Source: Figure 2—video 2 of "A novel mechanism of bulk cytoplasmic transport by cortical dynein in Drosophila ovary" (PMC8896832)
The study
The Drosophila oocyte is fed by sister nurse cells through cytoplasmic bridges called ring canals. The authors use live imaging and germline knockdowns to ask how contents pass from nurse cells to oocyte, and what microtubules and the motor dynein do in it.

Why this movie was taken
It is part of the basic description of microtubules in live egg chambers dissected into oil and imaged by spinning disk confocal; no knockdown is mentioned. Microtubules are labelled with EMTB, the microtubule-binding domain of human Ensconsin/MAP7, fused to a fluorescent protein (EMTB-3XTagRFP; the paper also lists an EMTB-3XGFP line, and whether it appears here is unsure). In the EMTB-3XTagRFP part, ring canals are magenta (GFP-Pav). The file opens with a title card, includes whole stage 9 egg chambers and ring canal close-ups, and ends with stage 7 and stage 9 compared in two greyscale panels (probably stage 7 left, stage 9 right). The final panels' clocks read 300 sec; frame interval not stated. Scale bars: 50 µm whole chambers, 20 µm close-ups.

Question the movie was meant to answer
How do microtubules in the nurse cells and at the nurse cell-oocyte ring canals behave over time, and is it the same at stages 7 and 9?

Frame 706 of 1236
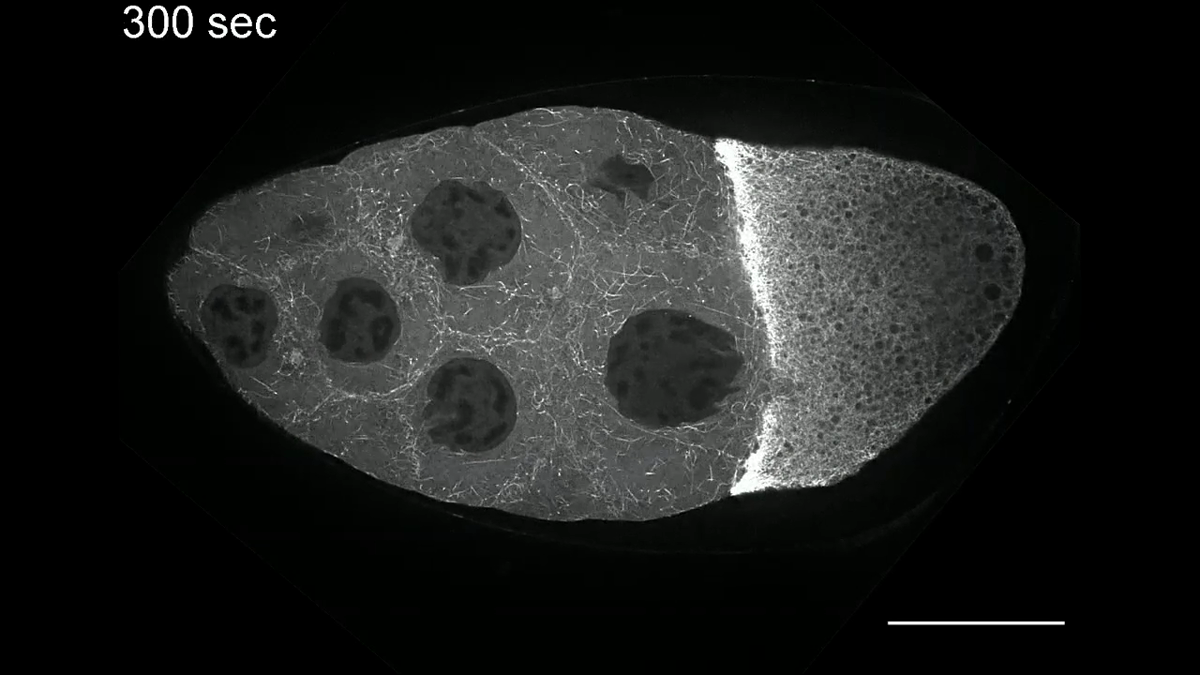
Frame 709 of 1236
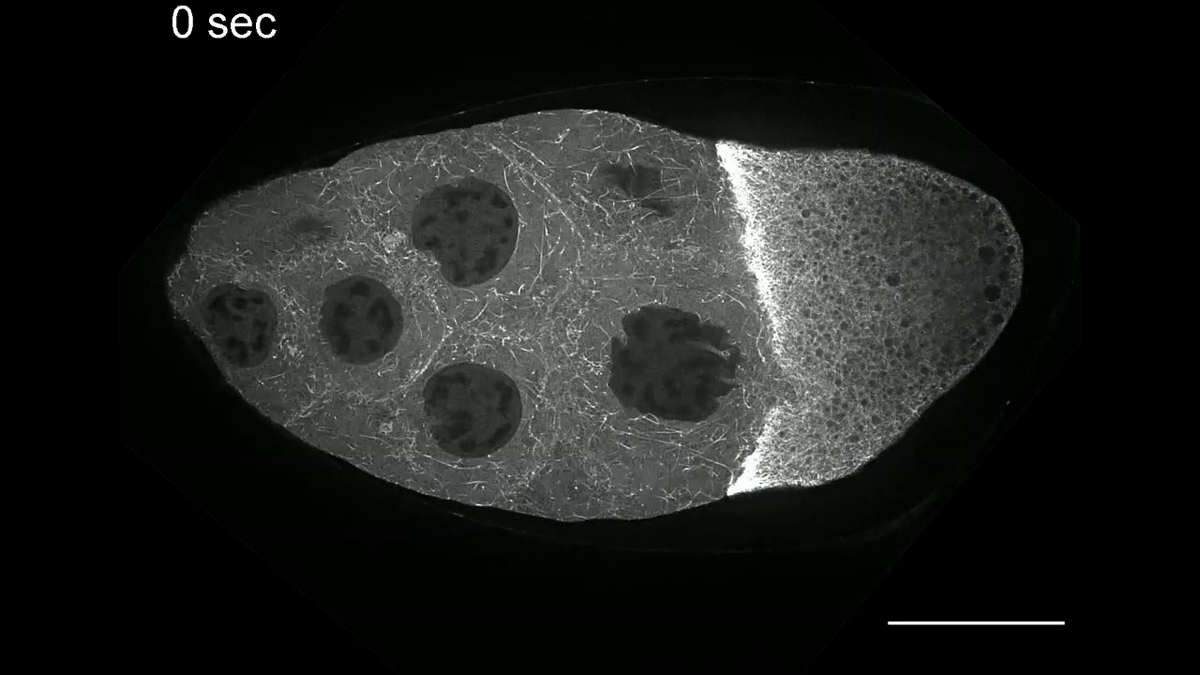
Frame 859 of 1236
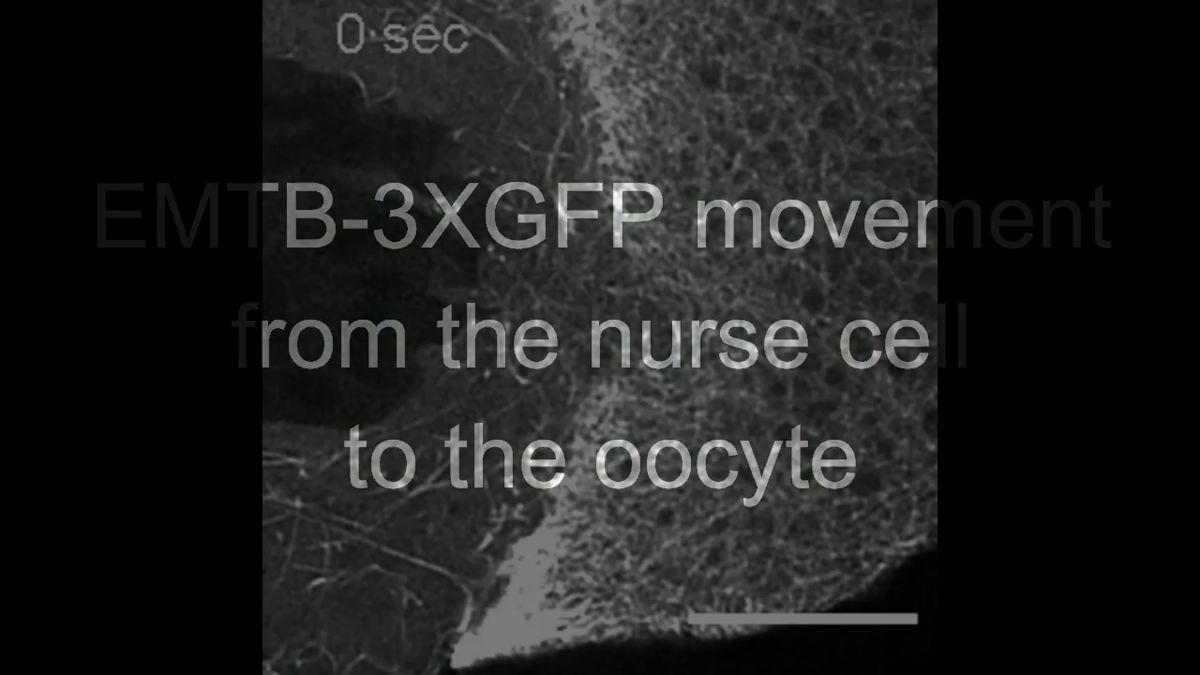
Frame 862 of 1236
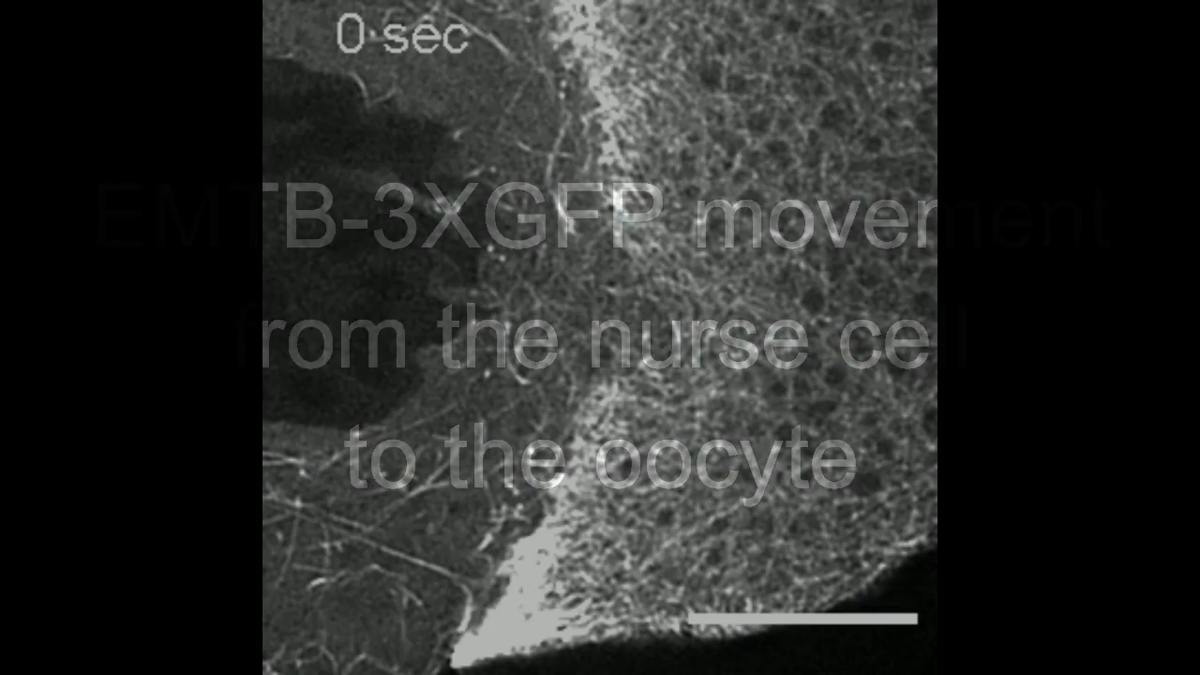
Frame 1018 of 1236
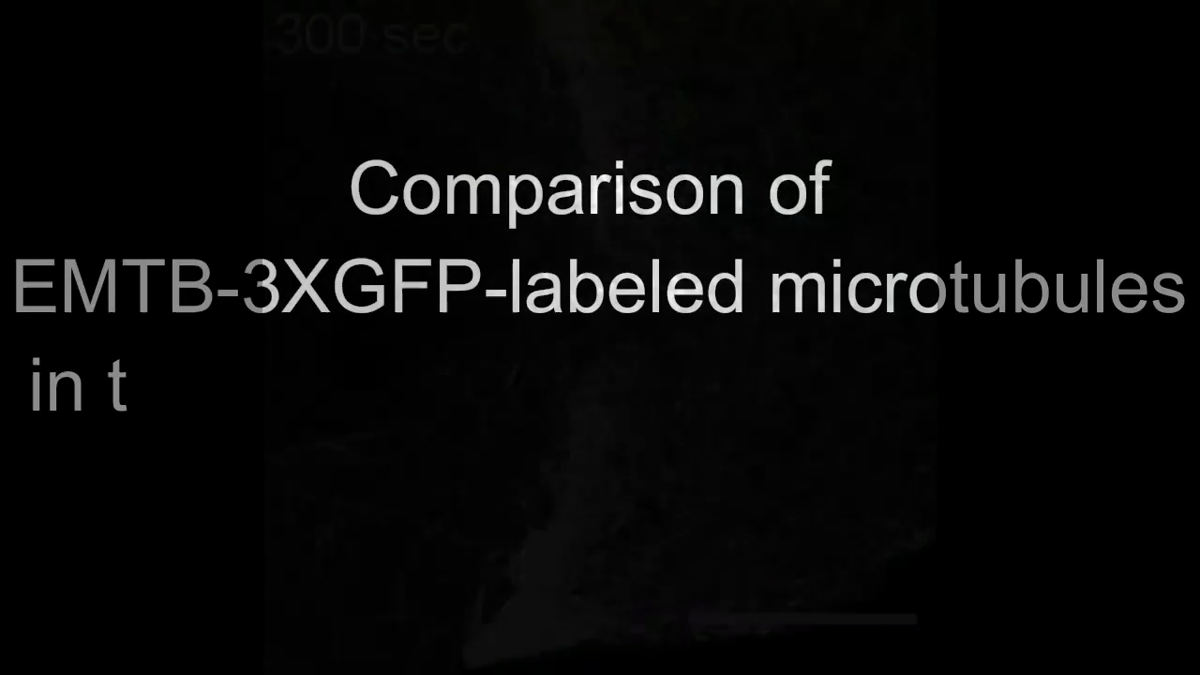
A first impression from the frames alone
The nurse cell nucleus at the canal is furrowed toward the oocyte and smooths within minutes. Deep clefts concentrate on the side facing the canal, with EMTB-positive streaks inside them at 0-95 s. The outline is smoother from about 210 s but keeps some clefts at 300 s. The stage 7 nurse cell nuclei and most others in this chamber are round. Polarised folding could mean that microtubules or canal-directed cytoplasm pull on or indent the envelope, so that the nucleus records local force. The smoothing roughly overlaps the pocket phase at the canal, but a link is speculative. Drift through a folded nucleus could also change the outline.

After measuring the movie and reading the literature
Nurse cell nucleus with microtubule-filled folds partly smooths
In one live fly egg chamber, the nucleus next to the bridge into the egg cell has deep folds holding microtubules that partly smooth within five minutes, but only one of nine nuclei beside egg cells showed this, and one flat imaging plane cannot rule out that the nucleus simply turned.

Two limits come first. The movie is a single plane, so a turning nucleus cannot be excluded, and no matched loss of microtubules or dynein is available. Cause is therefore untested.

Nurse cells feed the oocyte through ring canals, and at stage 9 their microtubules move constantly. The first reader saw that the nucleus nearest a canal was furrowed toward the oocyte and smoothed within minutes, and suggested that it records local force.

The furrows are real in this one nucleus. Two clefts about 8 µm deep open on the canal side, and the upper holds curved filaments whose shape changes between frames. Over 300 s fold area falls from about 0.13 to 0.085 of the hull, the deepest fold falls to about 6.5 µm, and filament signal deep in the folds falls from over 1000 pixels to under 250 (scale). Filament loss accompanies shrinkage; which comes first was not tested. There is no lateral drift or splice. The whole view and the second play are the same recording, not replicates.

The polarity does not generalise. Of nine nuclei beside an oocyte in four stage 9 chambers, judged by eye, one has deep folds toward it. The central Patronin nucleus has slight notches there, which mildly favours polarity. In Jupiter-GFP, one nucleus abutting the oocyte is scalloped on the far side and smooth toward the oocyte, and the canal-facing nucleus is smooth. In the GFP chamber itself one nucleus is notched away from the oocyte and another opens an anterior cleft (0.031 to 0.058) while the canal nucleus smooths.

Several measurements count against an active, microtubule-driven change. The section grows 7-10%, and chromatin pattern decorrelates in all five tracked nuclei, as expected if nuclei turn or shift. A test of whether dents face brighter Patronin signal agreed in one of two nurse cell nuclei. Two low-contrast nuclei gave high defect values that I judge to be mask errors.

I favour locally reshaped, loose envelopes over plane shift only slightly, at about equal odds of 40% each, with a canal-directed pull unlikely at 7%.

The source paper's text, Figure 2, its first supplement and the reporting form say nothing of nurse cell nuclear shape; other figures were not opened. The nearest paper read shows microtubules indenting the oocyte nucleus. A recalled study of nurse cell nuclear wrinkling could not be found and may already cover this. It is a modest new case of a known kind.

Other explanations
1. A folded nucleus rotating or shifting through one optical plane, as main cause of the smoothing: about 40%. For: section grows 7-10%, chromatin decorrelates in all five nuclei, single plane. Against: filament shapes change within the cleft, no lateral drift; the section changes have mixed signs, which does not exclude a z shift. Unresolved.
2. Canal-directed pull folds that side specifically: about 7%. For: this one nucleus; slight notches on the oocyte side of the central Patronin nucleus (defect 0.020-0.022). Against: 8 of 9 oocyte-adjacent nuclei lack deep folds there; one Jupiter nucleus folds on the opposite side.
3. Osmotic or mounting stress in oil wrinkling some chambers: about 15%, may overlap with the others. For: chamber-to-chamber variation. Against: one nucleus gains folds while another loses them.
4. EMTB overexpression: weakened, since endogenously tagged Jupiter also shows scalloping.
5. Segmentation, bleaching or loop artefact: rejected.

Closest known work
PMC5414183 (opened) is the nearest paper read: it describes microtubules pushing and indenting the oocyte nucleus in live Drosophila egg chambers, with indentations that do not predict displacement. Same: microtubule-associated envelope dents, same tissue. Differs: oocyte nucleus, slow migration. Left as new relative to it: deep clefts in a nurse cell nucleus with filaments inside, partly closing in 5 min (1 nucleus).
PMC12174318, PMC13751303, PMC11212868 (abstracts only): microtubules linked to nuclear invagination, shape fluctuation or damage in other cells.
PMC12915960 (abstract only): actin positions nurse cell nuclei for dumping.
PMC4349088 (abstract only): condensin and chromatin-envelope tethers shape Drosophila envelopes; an internal-force alternative.
Leads from memory, not found in five searches and unread: a 2023 Nature Physics study of nuclear wrinkling in Drosophila nurse cells, and work by Hampoelz and colleagues on microtubule-driven envelope fluctuations in fly embryos. If the first is as I recall, wrinkled nurse cell nuclei are already known and little is left as new.

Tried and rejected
Global masking of the close-up joined the nucleus to the timestamp and edges; replaced by a text-free window. First version of that script failed. Patronin sector test was mixed: 1 of 2 nurse cell nuclei. The lower TagRFP nucleus gave defect 0.11-0.13, higher than the folded nucleus; the mask is low contrast (cytoplasm 42-55 against nucleus 31-40) and the nucleus looks round by eye, so the number is set aside but reported. The anterior nucleus in the GFP chamber rose from 0.070 to 0.108 but its mask is also rough. Dynein dependence: nuclei in Dhc64C-RNAi look smooth in thumbnails, but the chambers differ in size and stage, so uninformative. Whether filaments leave before or after the cleft shrinks, and any link to a pocket phase at the canal, were not tested.

